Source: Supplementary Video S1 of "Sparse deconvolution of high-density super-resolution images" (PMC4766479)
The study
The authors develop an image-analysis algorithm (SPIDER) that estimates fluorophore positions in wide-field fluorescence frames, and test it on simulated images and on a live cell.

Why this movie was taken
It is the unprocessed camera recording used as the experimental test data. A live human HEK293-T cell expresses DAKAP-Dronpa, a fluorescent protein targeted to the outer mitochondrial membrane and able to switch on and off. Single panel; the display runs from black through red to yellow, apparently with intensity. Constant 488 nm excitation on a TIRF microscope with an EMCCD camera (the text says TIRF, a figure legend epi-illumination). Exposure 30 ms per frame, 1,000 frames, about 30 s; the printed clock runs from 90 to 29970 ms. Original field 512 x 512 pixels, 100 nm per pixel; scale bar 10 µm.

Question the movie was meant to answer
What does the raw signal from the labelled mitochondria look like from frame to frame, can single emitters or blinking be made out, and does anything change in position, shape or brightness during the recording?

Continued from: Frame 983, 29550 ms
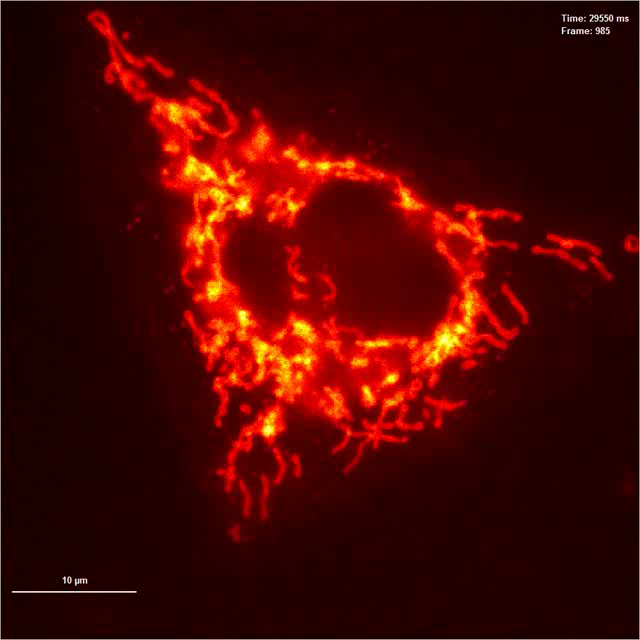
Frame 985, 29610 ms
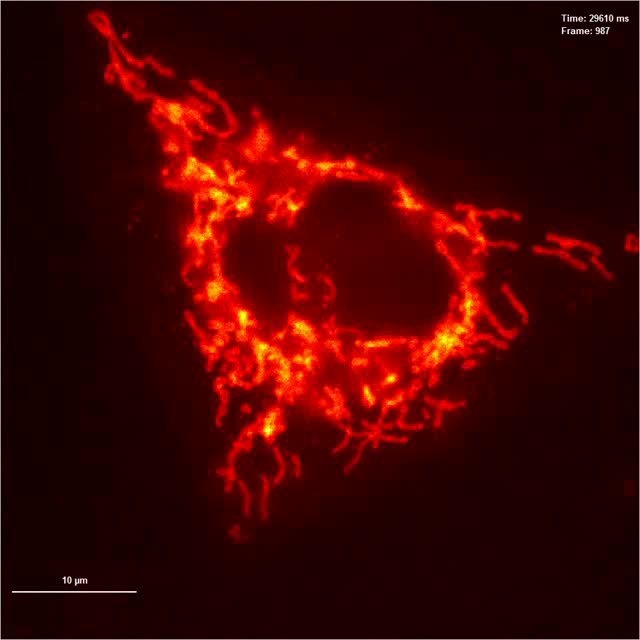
The mitochondria hold their arrangement over these 60 ms, and the two over the dark region remain apart, with the gap of roughly 0.6 µm unchanged. Even at 1 µm/s a tip would move only about 60 nm, so this shows that the separation is not single-frame flicker but says nothing new about tethering. No fission or fusion is visible elsewhere.

The Dronpa signal drops by about 12% across the network, in bright and dim tubules alike, and the haze and faint puncta dim as well. After nearly 30 s of constant 488 nm light, switching off and return should be close to balance, with bleaching adding only a slow loss, so independent molecules are unlikely to darken together this abruptly. The evenness of the fall and the similar drop at 8370 ms favour a frame-by-frame change in display scaling, or an illumination fluctuation. Individual blinking remains unresolved.

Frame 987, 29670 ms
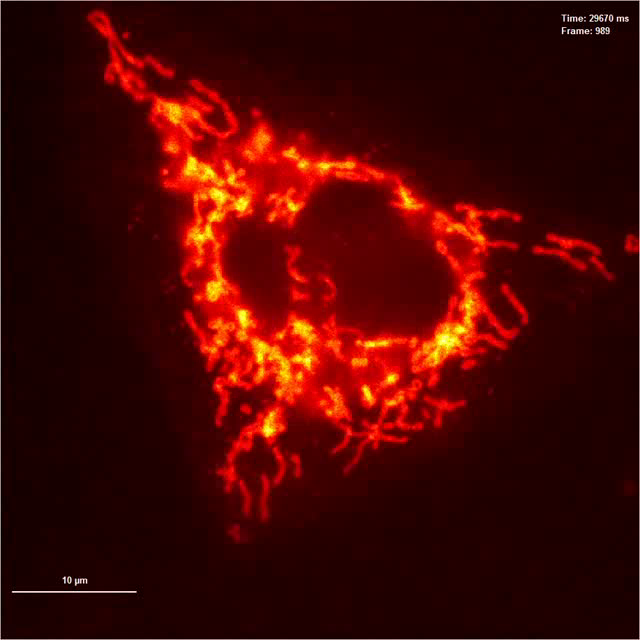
The mitochondria keep their arrangement over these 60 ms, and the two over the dark region remain about 0.6 µm apart, with no fission or fusion elsewhere. A small ring below and to the right of the nucleus regains its hollow centre without moving, as expected if its outer-membrane label had only been blurred at 29610 ms.

The Dronpa signal rebounds by about 13% across the whole network and its haze, returning to its level before the drop. This reversal rules out bleaching as the main cause. Coordinated return from the dark state is also unlikely: Dronpa molecules switch independently, with simulations that mimic them using off times near 300 ms (PMC5363082), so steady 488 nm light should hold a large population near balance rather than swing it within 60 ms. The even rebound favours display scaling, though an illumination fluctuation could contribute. Finer grain on bright mitochondria may include camera noise, so individual blinking remains unresolved.

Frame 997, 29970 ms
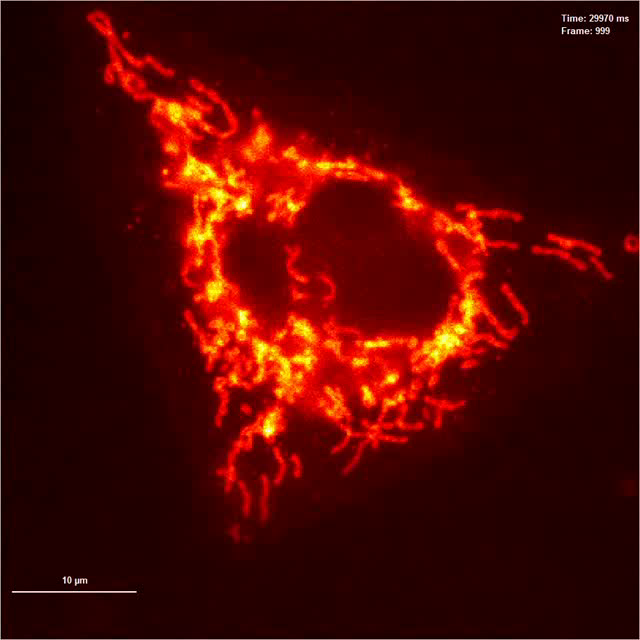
The mitochondria end the recording still largely anchored, with no fission, fusion or directed run in these 300 ms. A 1 µm/s run would cover only about three camera pixels, but the extension tubules and star-shaped cluster have kept their places for nearly 30 s, so most organelles are probably tethered or paused. Only a short stub remains of the thin tubule that had extended from the left wall of the dark region, and the two mitochondria over that region stay about 0.6 µm apart. The organelle at the field edge is still an open ring at the same site; it has kept this form for several seconds, which favours a real change of shape over momentary loss of detail.

The Dronpa signal changes little until the last 60 ms, then becomes slightly brighter and grainier. Return from the dark state should not act so abruptly across many mitochondria, so display scaling, illumination or encoding is likelier. Much label still emits, although display scaling could hide gradual switching off or bleaching. Overlapping emitters leave single-molecule blinking unresolved by eye.

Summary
This HEK293-T cell keeps Dronpa on the outer membranes of its mitochondria, which crowd around a dark region, probably the nucleus, and extend as tubules into its tapering extensions. Over about 30 s most of the network stays anchored. The extension tubules and star-shaped cluster keep their places to within tens of nanometres from 90 to 29970 ms, so most organelles are probably tethered or paused. The movement is local. From about 23.3 s a thin tubule grows roughly a micrometre from the left wall of the dark region, then retracts after 27.9 s. Two tubules over the dark region come within about 0.3 µm of each other by 26130 ms and are about 0.6 µm apart by 29550 ms, without clearly joining.

In other work, 488 nm light excites Dronpa and also drives it into a dark state. Here the displayed signal rises, then falls in the upper-left extension while the rest stays nearly level. Shared swings of 10 to 20% within 60 ms to about a second, equal in bright and dim tubules, are too even and reversible for bleaching. They probably reflect a display stretched afresh for each frame, or illumination.

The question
The movie answers this partly. The raw signal outlines continuous, grainy tubules and brighter perinuclear patches in haze. Single emitters and blinking cannot be made out: emitters overlap in the tubules, and the grain may include camera noise or compression. Faint puncta left of the nucleus recur near the same sites, shifting by at most a few tenths of a micrometre, but are unidentified.

Positions and most shapes barely change (90, 8370, 17850 and 29970 ms); the free tubules at the lower tip creep by only a few tens of nanometres. The clear exceptions are the tubule that extends and retracts and the ring that opens at the field edge. Displayed brightness cannot measure switching or bleaching. The background outside the cell roughly triples relative to the network after the first second, as expected if the display stretches a shrinking signal, so a real loss may be hidden.

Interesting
1. The thin tubule at the left wall of the dark region extends at up to about 0.5 µm/s and retracts about as fast. In other cells KIF5B pulls out such tubules along microtubules (PMC7478960). I am confident that it appeared and withdrew, less sure that a motor pulled it rather than a tubule swinging or tilting into focus. Labelled microtubules, KIF5B depletion and 3D imaging would test this.

2. Some mitochondria look like rings. The one at the field edge opens from a bright strip beside a dim centre into a clear ring between 18.0 and 21.8 s and stays open to the end. It could be curling, rounding or turning to face the viewer. I am confident of the change, not of its cause. A matrix marker with 3D super-resolution would distinguish these.

3. The upper-left extension climbs from about 0.4 to nearly the brightness of the lower-right perinuclear patch by 4 s, then sinks to about 0.7 by 18 s and stays there. Weaker illumination, and so later switching off, could explain both phases once the display is rescaled; focus drift or regional Dronpa recovery are alternatives, and my confidence is moderate at best. Raw intensities, an illumination map, a non-switching outer-membrane marker and a brief 405 nm pulse to restore dark Dronpa would help separate these.

